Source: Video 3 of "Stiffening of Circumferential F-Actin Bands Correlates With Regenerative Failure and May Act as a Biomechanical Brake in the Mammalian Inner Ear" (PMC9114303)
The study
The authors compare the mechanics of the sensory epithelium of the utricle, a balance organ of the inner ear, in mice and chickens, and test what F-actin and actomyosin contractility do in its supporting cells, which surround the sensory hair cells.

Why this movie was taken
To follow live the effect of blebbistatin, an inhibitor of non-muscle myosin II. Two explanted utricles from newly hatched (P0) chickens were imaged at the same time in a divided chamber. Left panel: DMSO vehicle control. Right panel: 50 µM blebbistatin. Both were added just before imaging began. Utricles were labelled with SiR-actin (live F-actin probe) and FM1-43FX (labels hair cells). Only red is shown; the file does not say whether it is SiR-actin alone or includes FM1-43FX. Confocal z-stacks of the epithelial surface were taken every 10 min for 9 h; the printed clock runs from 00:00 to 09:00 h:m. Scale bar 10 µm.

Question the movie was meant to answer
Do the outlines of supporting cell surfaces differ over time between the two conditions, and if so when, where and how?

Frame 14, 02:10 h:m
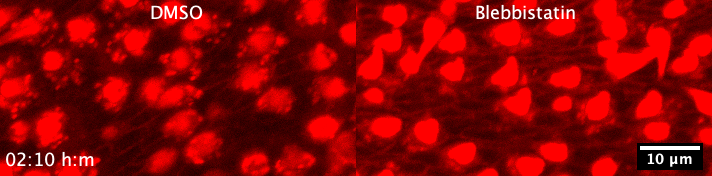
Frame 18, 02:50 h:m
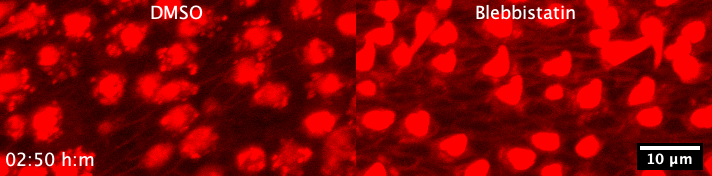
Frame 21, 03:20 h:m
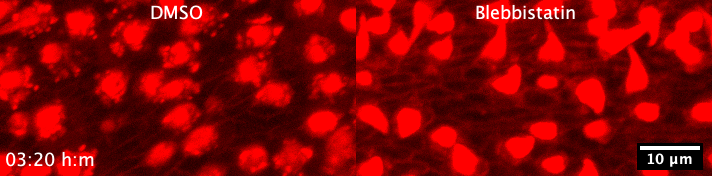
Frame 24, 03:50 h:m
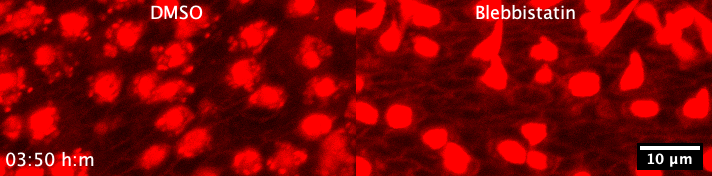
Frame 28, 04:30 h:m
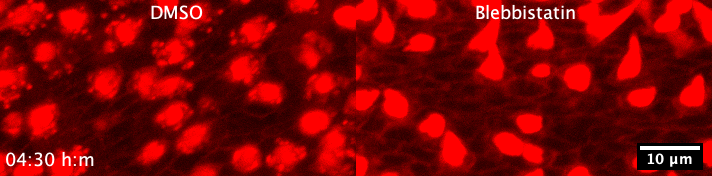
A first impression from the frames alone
A hair cell extends a point to a small neighbour, the two close up, and the neighbour disappears. The notes treat the transient point and the vanishing body as separate events, but the frames link them. At 02:50 the centres are roughly 9 µm apart. At 03:00 the large cell has a tail reaching the small body. By 03:20-03:30 they abut, with centres about 5 µm apart, and the small body is absent by 03:50 while neighbours stay saturated. Inference: two bundle tips stuck together and one was torn off or pulled over, or a damaged hair cell was extruded or engulfed. Contact before loss makes independent fading less likely, though it could be coincidence. The movie shows one such case.

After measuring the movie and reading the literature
Hair-cell profiles touch, then one disappears from view
In one balance-organ explant treated with a myosin blocker, the bright point of one hair cell swung over to a small neighbour, and that neighbour moved about 5 µm towards it and then blurred and faded from the image; this was seen once, and why it happened is untested.

What cannot be tested comes first. The file is one flat, saturated red channel, so depth, channel, cell death and the fate of the cell below are unknown, and there is one explant per arm. This is one event, and contact does not predict loss: of 6 touching groups from 03:00 on in the blebbistatin panel, 1 lost a member.

Hair cells of the bird utricle carry tapered, actin-rich bundles. Here they appear as saturated blobs, some with a point. The first reader saw one blob send a point to a small neighbour, close up with it, and the neighbour vanish.

That sequence is there. The large profile's point faced up-right for nearly two hours, then in one 10 min step faced the small body. A dim bridge joined them at 03:00 and 03:10. Centre distance fell from 8.6 to 4.1 µm. Most of that was the small body's own movement, about 5.5 µm against three neighbours. Its 40 min displacement, 3.5 µm, is the largest of 860 overlapping windows in that panel (99%: 2.24 µm). It blurred, dimmed from 03:30, was a ghost at 03:50 and gone at 04:00. Neighbours stayed saturated.

The cause is inferred. A pivoting point looks like a tilting bundle. At 00:00 tapered profiles in the same panel met and had let go by 00:40, so tips seem to stick and release here. The source shows tilted, flattened bundles in blebbistatin sections, and the tissue lay hair-cell side down. I favour two stuck bundles, one pulled over or detached (0.5).

Several measurements go against it. The small profile had shrunk 11% before contact, more than its neighbours, which suits a cell already leaving (0.25). The bridge fell to background at 03:20 while approach continued. At 03:40 the ghost stepped sideways and may be another part of the cell. The event coincides with the expansion that begins at about 3 h, and relative movement is generally larger in this panel than in DMSO, so local tilting with chance contact remains possible (0.2). Engulfment has no support: the large profile returns to its starting area.

The paper does not describe the event in the text, Figure 5 or the supplement text. The nearest paper opened, PMC5338920, describes ejection of hair-cell tops with their bundles after damage. What is left as new is only the order of point, displacement and loss in one pair of cells. I claim nothing for blebbistatin, or for hair cells in general.

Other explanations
(a) Extrusion of a damaged cell or its apical cap, contact secondary: about 0.25. For: profile shrinkage before contact, travel of the whole profile, blur then loss, emptied site; apical ejection is described. Against: no actin ring or cable seen at the site (weak, since signal is low); does not explain the neighbour's pivoting point.
(b) Local buckling or tilt out of the imaged depth with chance contact: about 0.2. For: expansion starts about 3 h and buckling follows; two other profiles also change points at 03:00-03:20; relative movements are larger in this panel generally (median 0.31 versus 0.16 µm). Against: adjacent bodies stay sharp and saturated.
(c) Engulfment by or fusion with the large cell: below 0.05. Its area goes 609, 755 (03:30), 676, 607 px by 04:20; transient, explicable by tail and tilt.
(d) Dye loss or bleaching of one cell: below 0.05; does not predict displacement.
(e) Splice or drift: excluded for the relative motion.

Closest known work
PMC5338920 (passages opened) is nearest: after damage, supporting cells constrict the hair cell with an actin cable and extrude its apical part with the bundle (citing Bird 2010 in birds, Monzack 2015 live in mouse). Same: a hair-cell top leaves the surface. Differs: adult mouse, no neighbour contact, no myosin inhibitor. Left as new: only the order 'neighbour's point arrives, then displacement, then loss', in one event. PMC9114303 (source, opened): buckling and tilted bundles, no contact or loss. PMC4672683 (passages opened): chick utricle bundles purified by the twist-off method, so bundles can be detached mechanically; deliberate there. PMC4321040 (abstract listing only): bundle collapse and loss without hair-cell death after staurosporine; mouse cochlea. PMC13237412 (opened by keyword, no match). Bird 2010 and Monzack 2015 themselves were not found in the searchable set and not read.

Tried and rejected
Contact as a predictor of loss: rejected. Touching groups from 03:00 on in the blebbistatin panel: the event pair (lost one), the two bodies to its right, the lower-left pair, the top-centre pair, the lower-centre trio, the pair left of the event; 1 of 6 lost a member, and three of the others stay joined for hours (groups chosen by eye from the listing, crowded upper clusters and edges left out). Touching also occurs in DMSO, 2-6 groups per sampled frame, where profiles are blurred, so contact is not drug-specific. Automatic disappearance count: too noisy, not used. Pointed-profile fraction: DMSO 4/19 to 10/20, blebbistatin 2/13 to 8/16, no useful difference. Area transfer into the large cell: transient only. Whole-panel phase correlation: jumpy, replaced by neighbour references.

